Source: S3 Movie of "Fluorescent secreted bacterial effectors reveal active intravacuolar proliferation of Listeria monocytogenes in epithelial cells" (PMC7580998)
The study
The authors tag secreted bacterial proteins with FAST, a small protein tag that fluoresces when it binds a dye supplied in the medium, and follow infection of human epithelial cells live. Bacteria enter cells inside membrane vacuoles. Listeriolysin O (LLO) is a secreted pore-forming toxin known for its role in escape from vacuoles.

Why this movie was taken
To see LLO made by bacteria inside cells. LoVo cells (human colon adenocarcinoma line) are infected with Listeria strain LL195, which makes LLO-FAST from its own hlyA locus and constitutive mCherry, marking the bacteria. SiR-actin (purple) labels actin. The movie caption gives FAST as orange and mCherry as cyan, but the matching figure gives LLO-FAST as cyan and mCherry as orange; the rod shapes seen in orange fit the figure. Spinning disk confocal, single merged panel. Gentamicin in the medium kills extracellular bacteria. The printed clock runs from 160 to 490 min, apparently after infection; frame interval probably 15 min. Scale bar 5 µm.

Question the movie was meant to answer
Where is the LLO signal relative to the bacteria, and how do the bacteria's arrangement and number change over time?

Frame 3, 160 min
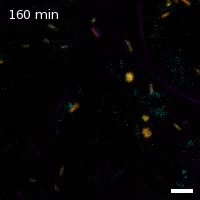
Listeria are living inside LoVo epithelial cells, whose cortical actin shows as a faint arc along what is probably a cell border. After entry each bacterium sits in a membrane vacuole. From other work, secreted LLO binds cholesterol in that membrane and perforates it, and bacteria that reach the cytosol can divide and recruit actin through ActA. Because LLO can also damage the host's own membranes, its activity and stability are normally restrained in the cytosol [PMC5671954]. LL195 tests where the toxin goes: mCherry fills the bacteria, while LLO-FAST reports toxin wherever it accumulates enough to bind dye.

At 160 min the infection is still sparse. Most bacteria are single rods about 1.5–2 µm long, scattered with no colony, so little multiplication has accumulated here. One rod is lined by actin, which suggests cytosolic access, though actin can also gather around entering bacteria. LLO-FAST shows no clear ring around any bacterium. One patch abuts a short rod or pair. The weak, speckled signal elsewhere is probably host background or trapped dye, because cells infected with Listeria lacking FAST show similar speckle in a companion movie. Three compact round bodies, up to 2 µm across, carry strong mCherry-channel signal; two were already in view at 130 min. They may be packed vacuoles, bacteria being degraded or autofluorescent lysosomes. Whether they grow or acquire an LLO border should help separate these.

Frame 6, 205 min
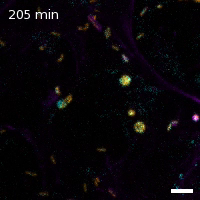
The two larger round bodies now look more like vacuoles in which Listeria are multiplying. Each widens, from about 1.6–1.8 µm to 2.0–2.4 µm, roughly doubling in volume if spherical, which would fit about one bacterial division in 45 min. Their interiors become grainy, as if packed with short cells, and LLO-FAST at least doubles relative to mCherry without forming a clean ring. Toxin is probably being retained with these bacteria while the membrane holds, although swelling, autofluorescent degradative compartments remain possible. The small third body stretches into what looks like an end-to-end pair at 190 min and is compact again at 205 min, so it may be only one or two bacteria, and it shows no lasting growth.

Beside the separate short rod or pair, LLO-FAST has gathered into a persistent rounded patch about 2 µm across. This suggests toxin trapped in a compartment or membrane remnant rather than dispersed in cytosol.

Elsewhere, more rods are visible, still scattered and mostly without strong LLO signal. Division probably contributes, but movement and focus also change the count. One rod remains lined by actin, favouring cytosolic access over transient entry actin.

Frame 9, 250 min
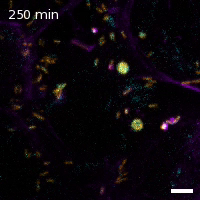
Two Listeria populations are diverging. Free rods rise from roughly 30 to nearly 50 and form small groups, especially near the neighbouring cell border, so cytosolic division probably contributes, though bacteria also enter the focal plane. Most carry little LLO-FAST, as expected if secreted toxin is diluted or degraded in cytosol.

The two large bodies stay round and intact, with LLO-FAST mixed through and along them, but they no longer grow alike. One widens from about 2.0 to 2.5 µm, nearly doubling in volume again, while the other stays near 2.4–2.5 µm; packing may still increase there without swelling.

The small third body disappears by 235 min, and two short rods lie at its place. This fits vacuole rupture and release, but a dividing pair seen from another angle, or drift out of focus, remains possible. The LLO-rich patch beside the other rods persists until 235 min, then is largely lost, perhaps as its compartment or remnant breaks up.

Actin gathers densely around several bacteria. The rod that had been lined by actin now has a short, bent extension of actin, about 2 µm long, beyond one pole. That polar arrangement supports cytosolic access and probably ActA-driven assembly.

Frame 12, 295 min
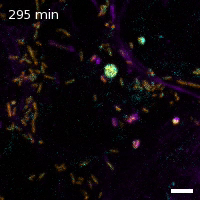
One of the two large vacuoles opens and releases its Listeria. It is still round and LLO-rich at 265 min, but by 280 min a loose cluster of roughly ten or more rods occupies its place, and by 295 min most have dispersed or left focus. This strongly supports a replicative vacuole over a degradative, autofluorescent body. LLO-FAST drops to traces as the vacuole opens, as expected if membrane confinement had concentrated the toxin. LLO perforation probably contributes, though swelling or bacterial crowding could also break the membrane. Actin already accompanies the cluster at 280 min, although some actin-associated rods lay beside the vacuole beforehand.

The other vacuole persists, widening to about 3 µm with LLO-FAST rising relative to mCherry, so toxin is still accumulating there. A smaller body across the cell border also becomes LLO-rich.

Free rods increase and gather into denser groups, mostly with weak LLO-FAST. Division probably drives much of this, with released bacteria and focus changes adding to the count.

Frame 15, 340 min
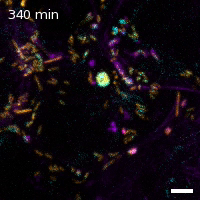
The remaining large vacuole still holds its Listeria while bacteria outside it spread along and beyond the cell border. It widens only slightly, to about 3.2 µm. LLO-FAST stays strong through its interior and is brighter along part of its edge at 340 min, which fits toxin retained near the membrane but isn't a complete ring. The smaller LLO-rich body across the border gives way by 310 min to a looser bacterial cluster about 2 µm across at the same spot, with LLO-FAST down by about three-quarters while mCherry falls less. It too probably opened: bacteria staying in view as the toxin goes argues against loss of focus.

Actin increasingly coats or trails rods at the border, and by 340 min several lie in the neighbouring territory. This suggests ActA-driven cell-to-cell spread, although no single rod can be tracked across and a few bacteria already lay there early on, so direct infection of that cell contributes. Two new compact LLO-rich patches there could be secondary vacuoles formed during spread, but no enclosing membrane is labelled.

Most other rods remain weak in LLO-FAST. Denser groups and rods 4–5 µm long, probably end-to-end daughters, fit continuing cytosolic growth and division.

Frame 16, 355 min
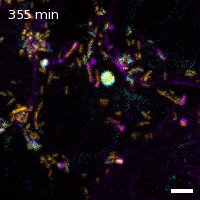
The remaining large vacuole still confines its Listeria: it stays about 3.2 µm wide, with LLO-FAST strong throughout and patchily brighter at its edge. Its membrane has evidently not failed, even though toxin has been concentrated there for hours. The first vacuole opened while smaller and with weaker LLO-FAST than this one now carries, so the amount of accumulated LLO alone probably doesn't set the moment of opening.

The two compact LLO-rich patches across the border are gone within 15 min. Rapid lysis of secondary vacuoles would fit, but so would movement out of focus. A new compact spot, about 1.5 µm across, beside the dense bacterial group combines LLO-FAST, mCherry and actin. It may be a bacterium newly enclosed in a protrusion or vacuole.

Outside, one rod has a curved actin tail about 3–4 µm long extending from one pole, longer than the short one seen at 250 min; its far end reaches the compact spot, so some of that actin could belong to the spot instead. Other rods carry actin at an end. This polar arrangement strengthens the case for ActA-driven motility in the cytosol, which probably also reshuffles the groups. These free rods remain weak in LLO-FAST, and no clear jump in their number is evident.

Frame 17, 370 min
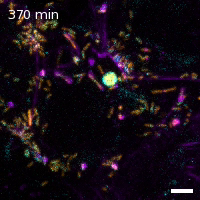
The intact vacuole keeps loading with toxin. It widens only slightly, from about 3.2 to 3.4 µm, but LLO-FAST now outlines almost its whole edge, beyond the mCherry-filled interior. That interior has stayed near 2.9 µm since about 325 min, so the LLO outline is expanding while the bacterial core is not. The earlier patchy edge has thus become a near-complete rim, which fits LLO bound to the vacuole membrane or filling a thin space between membrane and bacteria. The bright interior may be saturated, so the rim shows LLO in excess of bacteria rather than its highest concentration. A few rods and a spot of actin now touch the vacuole, but its sharp outline and retained LLO argue against leakage.

Outside, free Listeria are reshuffled. A rod still has a curved actin tail, but its position and orientation differ, and another is wrapped in actin; 15 min is too long to match individuals. Bacteria crowd the actin-rich border near the vacuole. The compact LLO-rich spot is gone from its place; an actin-positive body about 2 µm away has little LLO-FAST, so toxin loss after opening is possible but unproven.

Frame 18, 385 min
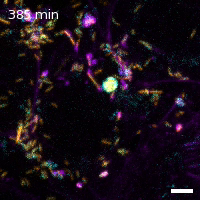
The surviving vacuole is still sealed, but its growth has paused: it stays about 3.4 µm wide and keeps its LLO-FAST, with no rods spilling out. The toxin rim is now uneven, thicker toward the upper side, where the outline bulges slightly. Bacteria shifting inside, or uneven LLO on a deforming membrane, could do this. Actin touches it only where neighbouring rods do and forms no coat around it, consistent with its bacteria still lacking access to cytosolic actin.

Beside it, a rod-shaped bacterium or end-to-end pair, about 5 µm long including its actin, has actin at both ends and has barely moved. Actin pushing from opposite old poles of a dividing pair would probably cancel out.

Across the border, a compact actin-rich body about 2 µm across now carries LLO-FAST where actin and mCherry dominated before, possibly a newly formed secondary vacuole. A larger body, about 3 µm across, combining actin and mCherry, also appears near the upper border, without comparable LLO. Free rods show no clear jump in number.

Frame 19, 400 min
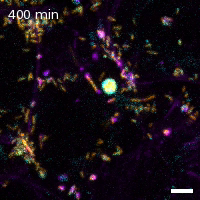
The surviving vacuole remains sealed and has rounded up again. The upper bulge is gone, so it was a passing deformation rather than the start of rupture. At about 3.5 µm wide, it has barely grown. LLO-FAST again surrounds nearly the whole mCherry-filled core, thicker in places, which supports toxin held at the membrane or in a thin space beneath it. No rods spill out, and still no actin coat forms.

Beside it, the rod or end-to-end pair keeps actin at both ends and has shifted by less than 1 µm, strengthening the idea of opposed forces, although tethering could also hold it.

Free Listeria pack more densely around a long rod or chain in the group farthest below along the opposite border; local division and actin-driven arrival could both contribute. Across the near border, the LLO- and actin-positive body probably persists, displaced by 1–2 µm, so it has not clearly opened. The large actin–mCherry body near the upper border is gone from its place, but a smaller one lies nearby; movement or breakup are both possible.

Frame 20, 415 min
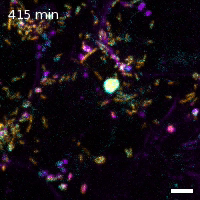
The surviving vacuole still confines its Listeria but is no longer quite round. It remains about 3.5 µm across, while its outline becomes angular and LLO-FAST thickens along its lower edge. The paler interior suggests more LLO relative to mCherry, though saturation makes that uncertain. This fits continued toxin retention in a deforming compartment; without loss of contents or signal, it is not rupture. Rods with weak LLO now lie closer beneath it, but a similar group was already nearby, so they need not have come from inside.

Outside, the bacteria rearrange faster than the vacuole changes. The rod with actin at both ends has left its place, ending its apparent stall; no nearby rod can be matched to it confidently. The dense group along the opposite border shifts about 3–4 µm away from the vacuole and loosens, and its bright long rod is no longer visible. Motility, host-cell movement and focus could all contribute. Near the lower border, several compact bodies combine actin with LLO-FAST, possibly bacteria in protrusions or secondary vacuoles.

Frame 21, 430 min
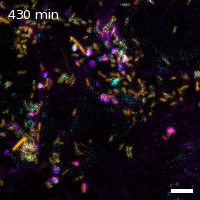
The last large vacuole has opened, freeing its Listeria into the host cell about 150 min after the first one did. The sealed, LLO-filled sphere of 415 min is gone, and rods now lie across its site and up to roughly 10 µm beyond, mostly on the side away from the opposite border. Many were already nearby, but about 15 more are resolved in that area than at 415 min, which favours rupture over loss of focus; a packed vacuole with a 3 µm bacterial core could plausibly have held that many.

LLO-FAST collapses with confinement. Only a patch about 2 µm across remains at the site, probably toxin on a membrane remnant, while the rods carry little. LLO perforation probably helped break the membrane, perhaps with crowding; the angular outline at 415 min may have been an early sign, but an earlier deformation reversed.

Most scattered rods lack obvious actin, unlike the actin-rich cluster left by the first vacuole, so newly released bacteria here may not yet have assembled it. Across the opposite border, a bright long rod is again visible beside a tighter cluster, so its earlier absence was probably movement or focus.

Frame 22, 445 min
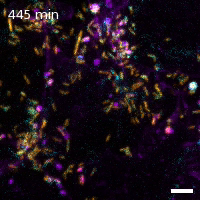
The freed Listeria are dispersing through the host cell while the toxin left behind breaks down or disperses. The LLO-FAST patch at the rupture site, about 2 µm across at 430 min, is reduced to one or two spots of 1 µm or less, as expected if a membrane remnant is fragmenting. The rods around it still carry little toxin. Some look longer or lie in end-to-end pairs, which would fit growth, but too few can be separated to be sure. A few now have actin beside them, but most still lack an obvious coat or tail.

Confinement may be starting again elsewhere. Near the right-hand cell border, a round body about 2 µm across is rich in LLO-FAST and mCherry. A weaker body was cut by the edge of view about 3 µm away at 430 min; it may be the same one drifting fully into view, so the rise in signal is uncertain. Another, near the upper border, combines LLO, mCherry and actin. Both could be secondary vacuoles formed during spread, though neither membrane is labelled.

The dense group along the opposite border loosens, and its bright long rod is gone from its place, consistent with continued motility or focus change.

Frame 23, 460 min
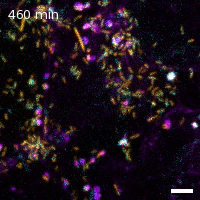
The freed Listeria have spread into the neighbourhood of the old vacuole, and its toxin remnant is essentially gone: the last distinct LLO-FAST spots at the rupture site have disappeared. Rods now extend toward the right-hand border and form loose clumps, one about 2.5 µm across, still with weak LLO. Growth, local division and host movement could all contribute, since the actin-marked border itself has changed shape and position. Few of these rods have obvious actin tails, so motility need not explain the spread.

Toxin is now concentrated at other sites. A bright round body, still about 2 µm across, lies roughly 5 µm from the one near the right border at 445 min. If it is the same body, it has moved intact: LLO-FAST is unchanged, while mCherry and actin are slightly stronger, though its signal is close to the display limit. A smaller compact body and an irregular LLO-rich patch with an actin projection, beside rods that had little toxin, also appear. Re-enclosure during spread would fit, but the patch could equally be a damaged compartment, and focus could contribute.

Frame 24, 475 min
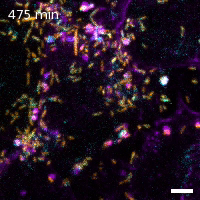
The freed Listeria keep rearranging, while LLO stays concentrated only where it seems enclosed. The bright round body near the right-hand border shifts by about 2 µm but stays about 2 µm across and strong in LLO-FAST, so a compartment there is probably still sealed. The smaller body near that border keeps mCherry and actin but loses most of its LLO-FAST, as expected if a secondary vacuole opened, though it now sits at the very edge of view and focus could contribute. The irregular LLO patch is now a compact spot flanked by actin and bacteria. That favours enclosure over a collapsing compartment, without proving it.

Near the upper border, actin-rich bodies containing bacteria enlarge and cluster, some with LLO, consistent with more protrusions or re-enclosure. The clump near the old vacuole has loosened. Near the upper border, a 5–6 µm rod or chain, probably the same one seen there since 430 min, rotates by about 20–25° without an obvious tail. It has turned one way and then the other in successive frames, so its turning is probably passive. Free rods remain poor in LLO, and their number shows no clear jump.

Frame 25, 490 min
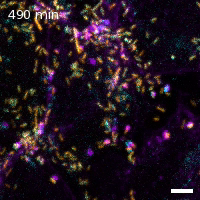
The last bright compartment near the right-hand border may have begun to open. Its candidate successor, about 2 µm away, is smaller and has lost most of its mCherry while keeping over half of its LLO-FAST and most of its actin. Rods now lie nearby. This fits bacteria leaving a toxin-bearing membrane remnant, like the patch left by the last large vacuole, though movement, a focus change or a different body could mimic it.

Near the upper border, bacteria and actin-rich bodies merge into a denser cluster. The long rod tilts by roughly 15°, now with actin alongside and near its lower end, so it could be pushed as well as carried passively. Elsewhere, a new streak of rod and actin about 5 µm long resembles a comet tail. Two actin–mCherry bodies by the lower-right border persist, poor in LLO.

By the end, free rods number well over a hundred, perhaps 150–200. Most still carry little LLO-FAST, supporting toxin accumulation mainly where membranes confine it, while cytosolic bacteria multiply and spread.

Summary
Listeria in these LoVo cells follow two courses, depending on whether a membrane still confines them. At 160 min, about 20 scattered rods share the field with compact, mCherry-rich round bodies. Two of these prove to be vacuoles in which bacteria probably multiply: they swell from under 2 µm and fill with LLO-FAST. One opens between 265 and 280 min, leaving an actin-rich cluster. The other reaches about 3.5 µm, gains a near-complete toxin rim by 370 min while its bacterial core stays near 3 µm, and opens between 415 and 430 min, adding roughly 15 rods around its site, most without obvious actin. Both lose most LLO-FAST as they open, and the second's toxin remnant is gone by 460 min. Companion movies agree: a similar body in strain EGD-e grows and opens between 480 and 510 min, and round bodies stay unlabelled by a cytosolic cell-wall probe that marks many neighbouring rods.

Meanwhile, free rods increase, form dense groups and recruit actin, with a short polar tail at 250 min and a longer curved one at 355 min. This suggests ActA-driven motility, and more rods beyond the cell border suggest spread, although some were there early. Small LLO-rich bodies come and go, possibly secondary vacuoles. LLO probably helps break confining membranes; once bacteria are free, dilution and degradation would keep its local level low.

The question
Strong LLO-FAST sits with bacteria packed in round vacuoles: mixed through the mCherry at 205–340 min, and also around its edge from 370 to 415 min. Free rods carry little, and release coincides with signal collapse (265–280 and 415–430 min). Scattered singles at 160 min become vacuolar clusters plus loose groups, and visible free rods rise from about 20 to well over 100, perhaps 150–200, by 490 min.

The movie answers location and arrangement clearly, but number only partly: focus, movement and release affect counts, and packed bacteria can't be resolved. The vacuole membrane is unlabelled and low LLO may go undetected, so this doesn't show that secretion stops in cytosol or that LLO alone causes rupture.

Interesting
1. Two neighbouring vacuoles open about 150 min apart, and the survivor carries more LLO-FAST than the first did before opening. In HeLa cells most bacteria leave entry vacuoles within 90 min [PMC9973280], and macrophage vacuoles that retain Listeria hold low-LLO, slow or non-growing bacteria [PMC5962784]; these hold abundant LLO and grow. LLO may be poorly active there, or membrane repair may keep pace. The delay is clear; its cause is unknown. Vacuolar pH sensors, LAMP1 and galectin-3 reporters, ESCRT depletion and LLO activity mutants would test this.

2. LLO-FAST falls within one 15-min interval of opening, while a small patch outlasts the second rupture by about 15–30 min. Membrane-bound toxin may clear more slowly than soluble toxin. The drop is convincing; the mechanism is a guess. Faster imaging with a membrane marker, proteasome inhibition and LLO PEST-region mutants could separate dilution from degradation.

3. Small LLO-rich bodies near borders often last only one to four frames, roughly 15–45 min, far less than the large vacuoles. In HeLa cells whole spread events average about 47 or 73 min by two routes [PMC12421892], so secondary vacuoles are plausible. Confidence is low for most, because focus could explain it, but one body lost LLO at 310 min while its bacteria stayed in place. Z-stacks of mixed host cells carrying different membrane labels, with ActA-deficient bacteria as a control, would test it.

